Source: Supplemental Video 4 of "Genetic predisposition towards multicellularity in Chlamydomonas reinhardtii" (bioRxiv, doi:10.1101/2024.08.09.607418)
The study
The authors mixed ten strains of the single-celled green alga Chlamydomonas reinhardtii, kept replicate populations for 40 weekly transfers either with a protist predator (Paramecium tetraurelia) or under selection for fast settling, and isolated strains that looked multicellular under the microscope.

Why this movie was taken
It belongs to a set comparing how an ancestor (Video 1) and evolved isolates (Videos 2-7) grow and reproduce. This one shows an isolate from a predator-exposed population, grown without the predator; the caption does not name the strain (by figure order perhaps PS02-40-A, unsure). An exponentially growing culture was vortexed, diluted in TAP medium and placed in a 96-well plate. Transmitted light, greyscale, no stain or fluorescent marker; single field near the centre and at the bottom of a well, 200x magnification. The methods give one image every 30 min for 72 h; no clock or scale bar is visible in the supplied frames. The black bands above and below are not part of the image.

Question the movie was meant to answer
How do the cells of this isolate reproduce, and if groups of cells form, do they arise by separate cells coming together or by daughter cells staying together after division?

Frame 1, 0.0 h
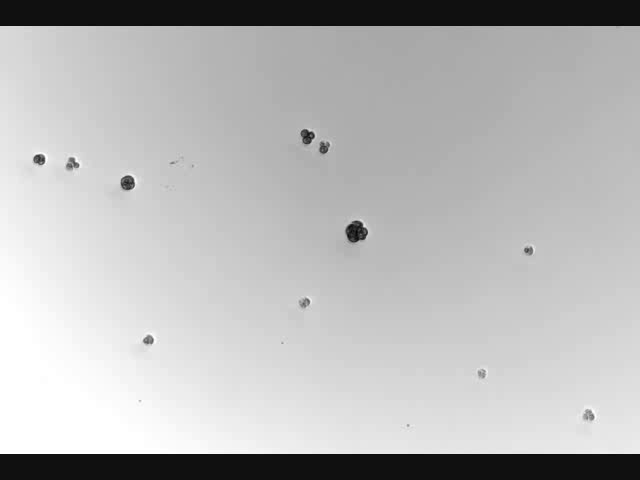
Each cell of *Chlamydomonas reinhardtii* is normally a free-living swimmer, with two flagella, a large cup-shaped chloroplast and a glycoprotein wall. It grows several-fold in size, then divides by multiple fission: it withdraws its flagella and cleaves in quick succession into 2, 4, 8 or more daughters inside the mother wall. The daughters then secrete a lytic enzyme that digests this wall, and they swim apart. Groups could therefore form in two ways: daughters may stay together because the wall persists or they adhere, or separate cells may meet and stick. Sparse seeding lets the movie tell these apart by following each founder.

The culture now consists of about ten well-separated founders, many of them already small groups. Near the centre, several rounded cells press together in a compact cluster; above it, a trio lies beside a smaller group, and another founder looks subdivided within a round outline, probably a cell that has divided inside its mother wall. Since the culture was vortexed, these groups probably hold together firmly, but one frame cannot show how they arose. The paler cells may hold less pigment, be thinner or in poorer condition, or lie out of focus; whether they grow will help decide.

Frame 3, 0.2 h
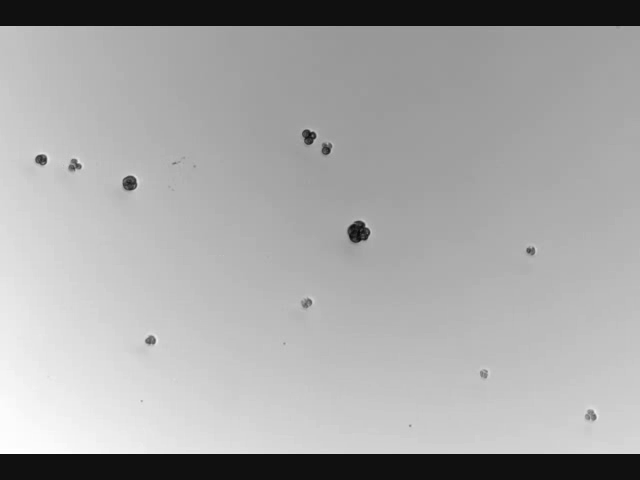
The founders did not visibly grow, divide or regroup over this interval, as expected for a cell cycle that takes many hours. Every group keeps its cell number and arrangement, including the compact central cluster and the trio with its smaller neighbour. All founders shift together by the same small amount, so this is movement of the field, and the overall dimming is a lighting change rather than pigment gain.

What the stillness does show is that these cells are not swimming freely. A motile *Chlamydomonas* typically covers around 100 µm per second and would have left its place long before this frame. These cells have probably settled on the well floor with flagella absent, inactive or stuck to the surface, or are still enclosed in a mother wall; the flagella are not resolved here. Cells that stay put rarely meet, so if this lasts, any enlargement of a group can be traced to its own divisions.

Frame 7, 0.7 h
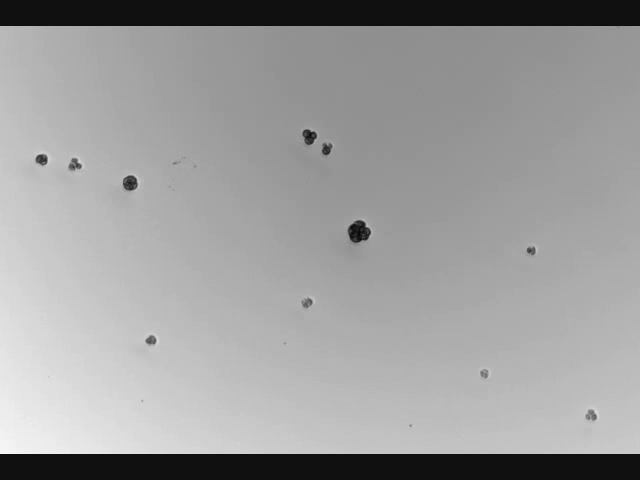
The founders again show no growth, division or hatching. Each group keeps its number and arrangement of cells, and the subdivided founder stays within its round outline, so no daughters have been released. This does not yet show that release fails: in ordinary *Chlamydomonas* a round of cleavage takes roughly half an hour to an hour and hatching can follow hours later, so a normal mother cell could look the same over this interval.

No single cell has swum in or joined a group, not even between the trio and its close neighbour, so proximity alone has not produced aggregation so far. Several founders, dark and pale, appear as trios. Multiple fission usually gives powers of two, so some trios are probably tetrads with the fourth cell hidden above or below, although loss of one cell or unequal division is also possible.

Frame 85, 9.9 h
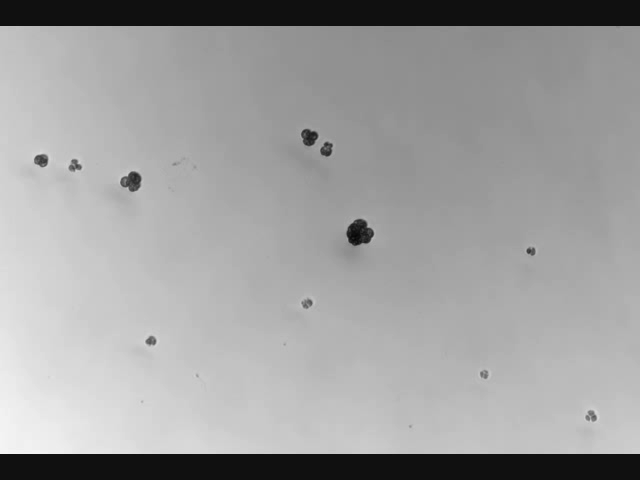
The subdivided founder has opened up without its daughters dispersing. For about the first 7 h it stayed round while its outline area grew by about 40%. Between 7.0 and 7.3 h, a single step between images, the outline broke into lobes, and now at least three rounded cells bulge outward, one pushed to the side but still touching its sisters. The mother wall has probably torn or been digested, as in normal hatching, while something else, such as wall remnants or sticky matrix, still holds the daughters. A stretched, intact wall is also possible, since the wall is not resolved. No outside cell approached, so this group came from one founder whose daughters stayed together.

The other dark groups have also gained roughly 35 to 45% in outline area, and several of their cells have divided. The central cluster's smooth cells become finely knobbed mainly after 7 h, the lowest cell of the upper trio is indented by about 8.5 h, and the large cell of its neighbour is split by 9.9 h. The pale founders have hardly changed in size or number, which favours poor condition, arrest or death over a mere focus difference.

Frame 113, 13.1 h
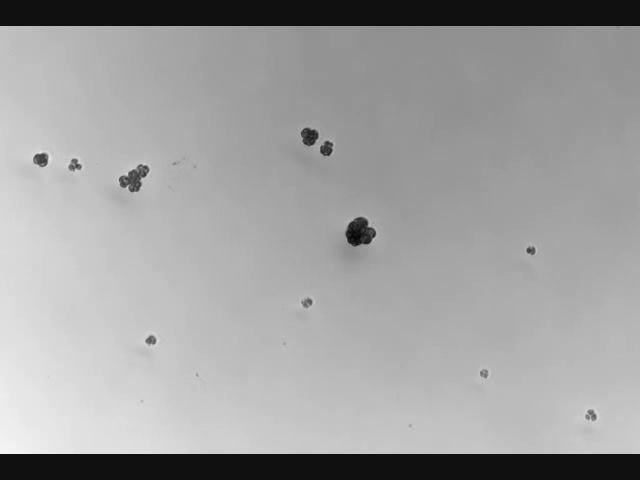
The daughters of the opened founder divide themselves, one after another, and their progeny remain attached. Its smooth lobes have become about four packets of smaller cells. The lowest lobe is already subdivided at about 10.3 to 10.8 h, while the side lobe stays smooth until about 12 h and cleaves only by 13.1 h. Another packet, first overlapped by its sister, swings outward from about 10.3 h and stands clear but still joined by 11.7 h. More cells of smaller size suggest cleavage rather than growth, probably multiple fission inside each daughter's own wall. Dividing in place before separating builds a group of sister packets, perhaps held by retained mother walls or matrix. These divisions came only a few hours after opening, so they could instead be late cleavages of the same fission cycle.

Cells in the central cluster, the upper trio and its neighbour also look more finely subdivided, probably from division, though overlap prevents counting. The pale founders remain unchanged.

A single small cell appeared briefly near the field's edge at about 10.4 and 10.9 h, swimming or drifting, and joined no group. Unicells thus exist here, but the visible enlargement comes from daughters staying together.

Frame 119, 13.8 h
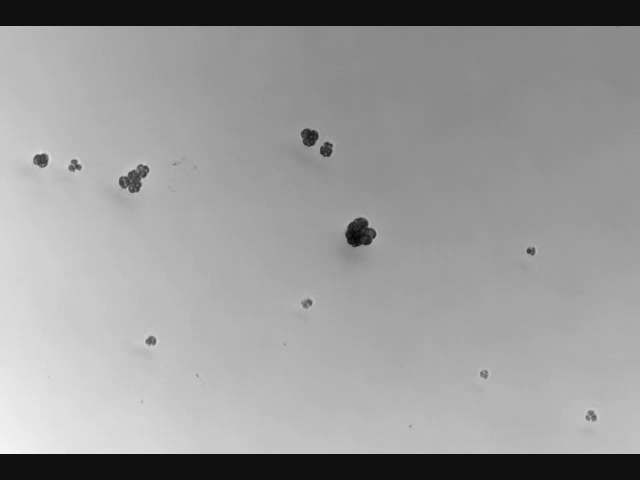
The culture nearly pauses at this scale: no founder clearly grows, releases cells or gains a neighbour. In the opened founder, the four or so packets keep their arrangement, including the outlying one, so the newly divided cells have not dispersed. Only its side packet changes, from a lobed outline to two halves separated by a pale line, probably a last cleavage or a small rotation. Under an hour is too short to call this failed hatching, since daughters may still be maturing inside their walls.

The pale founders are more telling because they have now been static for nearly 14 h. One still shows about four cells pressed into a round outline, and another remains an open trio. Sister cells can thus stay together without growing, so cohesion here does not depend on continued division. Probably these cells are arrested or dead and never completed hatching, which would make them weak evidence for an evolved change in separation. In the small pair, one cell is much darker than the cell touching it, suggesting sisters can differ in pigment or condition, though an overlapping hidden cell could also darken it.

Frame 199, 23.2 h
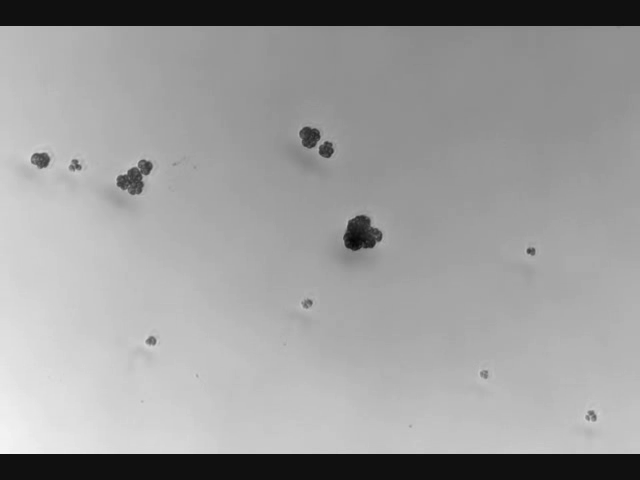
The dividing groups go through more growth and cleavage while keeping their progeny. In the central cluster, the smooth cells along one side become lobed between about 16 and 18.5 h, probably as each divides and its daughters push outward without dispersing. The whole cluster widens by about a quarter. If it expanded similarly in depth, that is just under a doubling of volume in 9 h. The opened founder's packets are fuller, darker and more finely knobbed, and its outlying packet still touches the rest nearly 10 h after the last note, which makes a mere delay before hatching less likely. The leftmost group and upper trio also look more subdivided.

The trio and its neighbour have nearly closed their gap, apparently by growth in place; contact now would not make them one clone. Faint rims around some groups could be retained wall or matrix, or just a focus effect. The pale founders remain unchanged at 23 h, strengthening the case for arrest or death.

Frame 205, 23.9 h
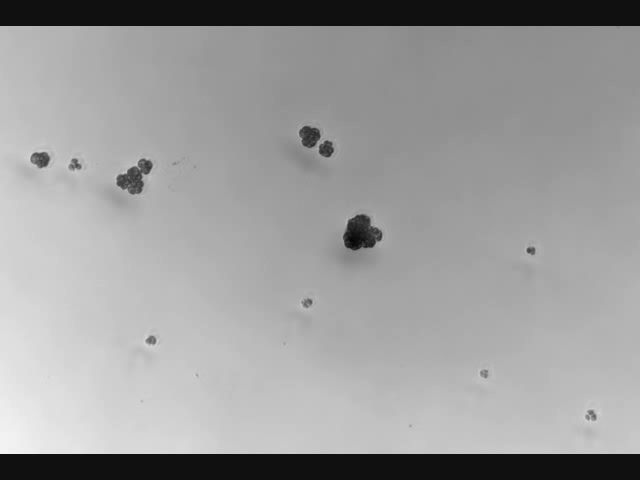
The culture makes no visible step in growth or division over these 40 minutes. The central cluster, the opened founder with its outlying packet, and the upper trio with its neighbour all keep their outlines and cell arrangement. No cell is seen leaving or arriving. A group that took about 9 h to widen by a quarter would gain only a percent or two in this time, too little to see, so the stillness does not mean growth has stopped.

The non-growing founders offer a small clue about cohesion. In the open pale trio, narrow clear gaps separate the cells, yet their spacing holds. Something transparent, such as a remnant mother wall or matrix, probably keeps them in place, though cells stuck individually to the well floor would look the same. Pale halos surround these founders as well as the growing groups, so the rims noted earlier are not specific to dividing groups and may be partly optical.

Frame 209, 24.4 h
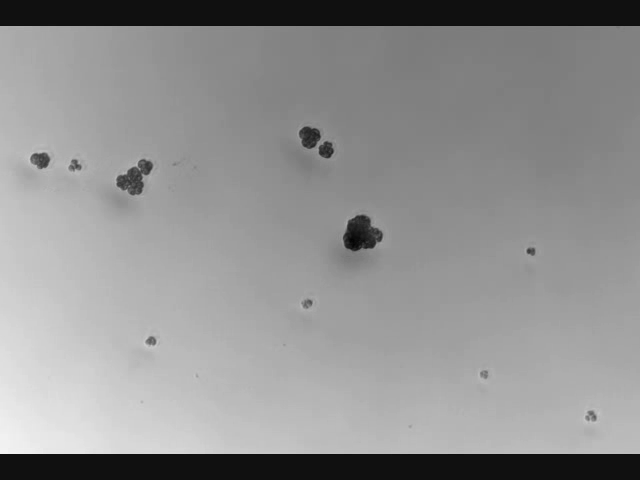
The culture again takes no visible step in half an hour. The central cluster, the opened founder with its outlying packet, and the upper trio with its neighbour keep their outlines and packets, while the small pair and the pale founders stay as they were. Cells and empty medium dim together, so this is a lighting change and not pigment gain.

Half an hour is about the time a round of cleavage can take in ordinary *Chlamydomonas*, so the lack of new furrows suggests that the visible cells are mostly between divisions, probably growing too slowly to see. Cleavage deep inside the dark central cluster would be hidden by overlapping cells. No swimmers appear around the growing groups either. That fits daughters being retained, although a fast swimmer could leave the field between images, so only the groups' unchanged outlines argue directly against release here.

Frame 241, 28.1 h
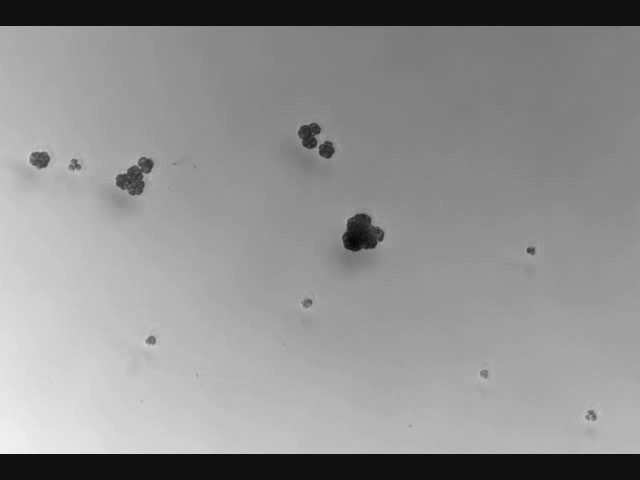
The upper trio loosens into an open, bent chain of three rounded packets without releasing any of them. It is compact until about 25.7 h, its lobes become more distinct by 26.3 h, and by 27.6 h one packet has swung outward, opening a cleft on one side while the chain stays connected. Swelling packets have probably torn or stretched part of the shared wall or matrix, much as in the founder that opened earlier, leaving local attachments as hinges. A three-dimensional group rolling over could look similar. If such attachments later failed, whole packets would break away, but no fragment has separated. The smaller neighbour keeps its place and arrangement as the trio opens.

The leftmost group becomes rounder and more evenly knobbed, suggesting growth with division or rearrangement of its cells. The central cluster widens only slightly, the opened founder keeps its outlying packet, and the pale founders remain inactive. No incoming cell contributes to these changes.

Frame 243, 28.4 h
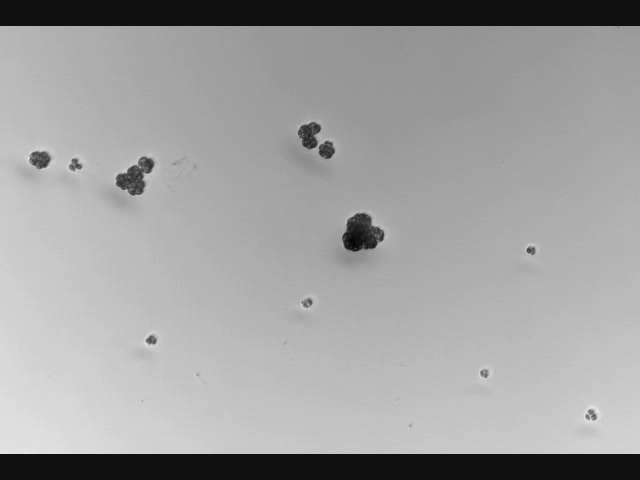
The groups hold their form between these two successive images, with no clear growth, division or release. The upper trio's bent chain keeps its cleft and all three packets, so the recent opening has paused or become too slow to see. Its packets also keep their angles to one another, but one imaging step is too short to tell a firm attachment from one that yields slowly, and adhesion to the well floor could also hold the packets still. The opened founder likewise keeps its outlying packet, and the central cluster keeps its outline.

The small founder below the opened one looks more sharply lobed, but cell edges and halos sharpen across the whole field, so this is a focus change, not a new cleavage. Because the halos change together around growing and inactive founders, they are weaker evidence for retained wall or matrix. No cell visibly joins or leaves a group.

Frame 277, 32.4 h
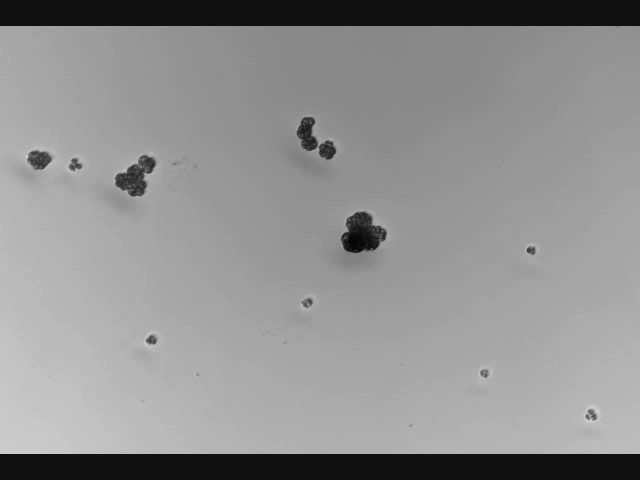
The upper trio keeps unfolding while its packets stay joined. Its end packet swings outward mainly between about 29 and 30.4 h, turning the sharply bent chain into a more open, still curved one, which then holds. The other two packets barely move, so a hinge at one junction fits better than the whole group rolling over, and the attachment at that junction can evidently pivot. Probably, growing cells strain the retained wall or matrix until part of it yields, and the remaining link lets the packet turn.

The central cluster appears to be undergoing similar strain. It widens by roughly a tenth, and deeper clefts now divide it into distinct lobes, probably expanding families of sister cells, but none detaches. The leftmost group lengthens from nearly round to oval, consistent with growth and division along one side. The pale founders remain inactive, and no incoming cell accounts for any of this enlargement, which again points to retained daughters.

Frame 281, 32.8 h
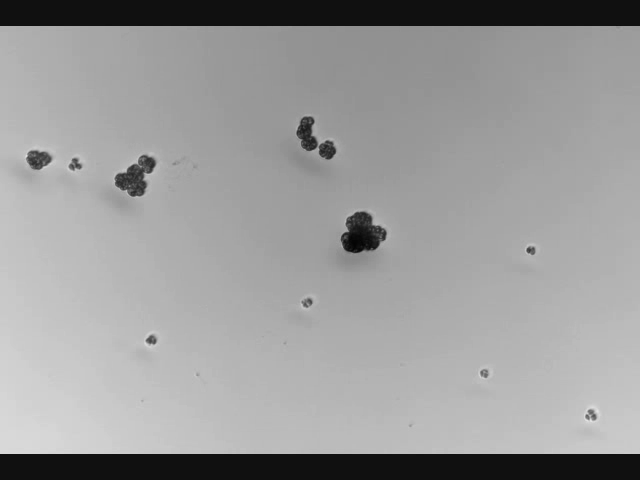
The leftmost group seems to begin opening into packets, while the rest of the culture makes no clear step. At 32.4 h it was a fairly smooth, knobbed oval. In the newest image a shallow cleft sets one large rounded lobe apart from smaller ones, with all of them still touching and the group hardly longer. A change this quick at nearly constant size is more likely a shift of existing cells than new growth. Probably the retained wall or matrix has yielded locally, as I suggested for the upper trio, although a slight roll of the group could also expose the cleft. If it deepens and the lobes spread apart, opening becomes the better explanation.

The upper chain keeps its curved form, and the central cluster and the opened founder with its outlying packet keep their outlines. The pale founders stay inactive, and no cell visibly joins or leaves.

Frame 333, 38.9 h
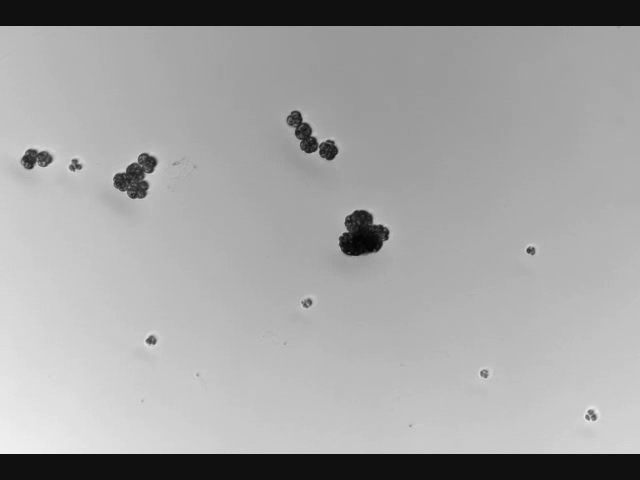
The leftmost group opens into packets, confirming the 32.8 h suspicion. Its cleft is already deep by about 34 h, and one rounded packet now meets the others at a narrow junction, with the group roughly a third longer. Growing sister families have probably strained the shared wall or matrix until it gave way except at that link. A slight roll no longer explains such a lasting spread.

The upper chain now becomes nearly straight. Its end packet swings out mainly between about 35 and 37 h, and its centre also moves away from the middle packet, leaving three rounder packets meeting at small contacts. Further yielding could free a packet as a multicellular propagule, but none has detached.

The central cluster widens by roughly a tenth, and the opened founder's packets become more distinct, its outlying one still attached. The chain's smaller neighbour now seems to touch it through growth, without evident cohesion. The pale founders remain inactive.

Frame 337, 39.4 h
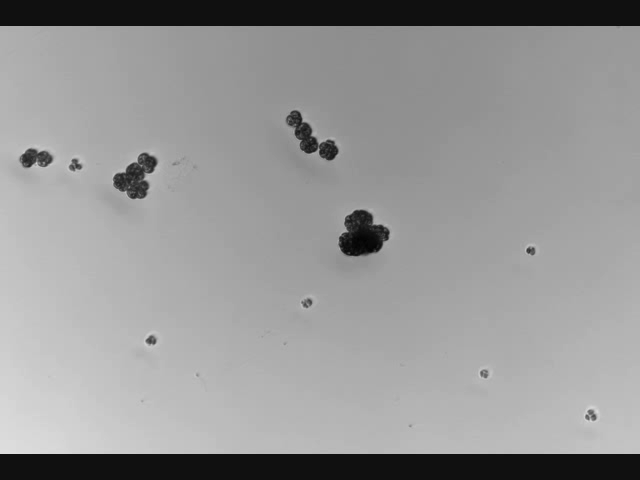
The culture makes almost no visible step in this half hour, except that the leftmost group may be unfolding slightly further. Its outermost lobe sits a little farther out and closer in line with the other packets, while the packet across the narrow junction stays put. That would fit slow yielding of the retained wall or matrix, as in the upper chain, but the shift is small and needs to persist before it counts as more opening.

The upper chain keeps its three packets and small contacts, and the opened founder and central cluster keep their lobes. Links this narrow have therefore not failed at once, although adhesion to the well floor could also help hold the packets in place. The small, dark founder below the opened one still shows about three lobes without enlargement, so dark pigment alone does not mark a growing founder. No cell visibly joins or leaves a group.

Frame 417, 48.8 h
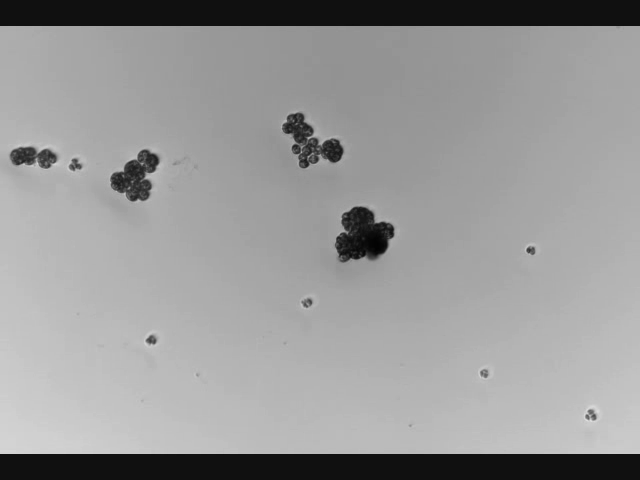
The upper chain breaks open packet by packet, but its cells still do not disperse. Between 40.1 and 40.8 h, the packet nearest the smaller neighbour abruptly becomes a loose spread of about eight or more small, rounded cells. That speed suggests rupture or digestion of an enclosing wall, exposing daughters that were already cleaved. The end packet loosens similarly between 46.7 and 47.1 h. One of its cells strays outward by 47.8 h, but by 48.3 h the end cells have drawn close again, as the middle packet also comes apart into lobes.

Hatching-like opening therefore does occur, so the main defect is probably in separation or swimming away. The first daughters remain for about 8 h, one across a small gap, perhaps held by transparent matrix, immotile or stuck to the floor. A cell drifting out and back suggests that the end cells, at least, are not fixed to the floor. The freed daughters also touch the compact neighbour, so contact here could bring different lineages together.

The leftmost group spreads further into a row. The central cluster splits more deeply into lobes, with small cells protruding at its lower edge. The pale founders remain inactive.

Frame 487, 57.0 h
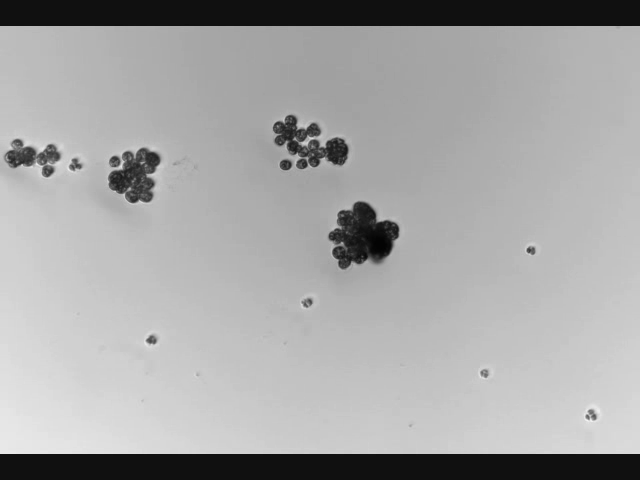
Hatching-like opening spreads to most of the growing groups, yet almost every daughter stays beside its sisters. The rest of the upper chain spreads into rounded cells at about 50 h. The leftmost packets begin to part by 51.5 h. The opened founder fills its upper notch with newly exposed cells mainly between 51.5 and 54.3 h, and the central cluster's left lobes break into separate rounded cells over about the same time. Each packet probably finished cleaving inside its wall, which then tore or was digested. The staggered timing suggests each packet follows its own cycle.

The upper chain's freed daughters enlarge while staying together, so being retained does not stop growth. Between 55.3 and 55.8 h, one shifts outward in a single step by about a cell's width, leaving a clear gap, and then stays put. Steady growth pressure alone would hardly do this, so a link may have failed or the cell may have moved itself. In other predator-evolved lines, cells inside colonies keep active flagella and can move within them without getting out (PMC5790280). The compact neighbour grows more knobbed without opening, and the pale founders remain inactive.

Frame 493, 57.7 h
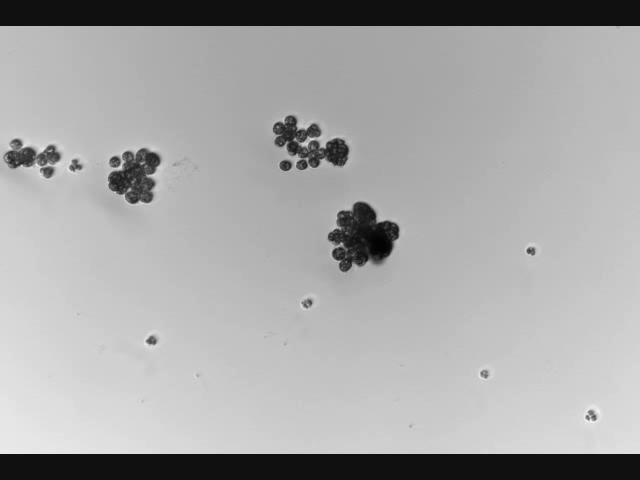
Retained daughters seem to be entering their next round of division while still beside their sisters. In the leftmost group, the cell hanging below the row was nearly round at 57.0 h and is broader and lobed by 57.5 h, keeping that shape afterward. A change of form at nearly constant size fits cleavage inside the cell's own wall, although a small rotation that reveals existing furrows could look similar. A lobed cell at the upper chain's edge already had this form at 57.0 h, so it may have divided earlier. If these cells later open into clusters, division of exposed daughters in place would be confirmed.

In the central cluster, the lowest cell shifts outward by roughly a fifth of its width, mainly before 57.5 h, and then stays beside its neighbours. Probably pressure from growing sisters moves it within a yielding attachment. The upper chain's displaced cell goes no farther, the compact neighbour stays closed, and the pale founders remain inactive.

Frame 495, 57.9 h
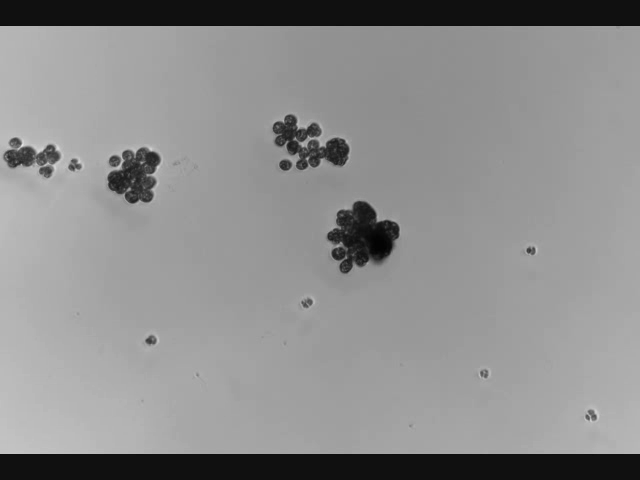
The culture makes no clear step in division, hatching or release between these two successive images, which are at most about one round of cleavage apart; in ordinary *Chlamydomonas* a round takes about 30 minutes (PMC9448001). The lobed cell hanging below the leftmost row keeps its form and now resolves into about three rounded parts. That fits the division in place suggested at 57.7 h, but illumination and contrast change across the whole field, so the crisper furrows are not evidence of fresh cleavage. The same caution applies to the small inactive founders, whose cells look more distinct without any gain in size.

One cell does move. In the central cluster, the lowest cell edges outward again by roughly a sixth of its width and becomes oval, leaving only a narrow contact with its sisters. Probably its attachment is yielding, by stretch or by the cell's own movement. The upper chain's displaced cell remains beside its sisters across the same gap, and the compact neighbour stays closed. One large upper lobe of the cluster still looks smooth beside knobbed packets, so sister families are probably at different stages of growth and division, although depth could hide its furrows.

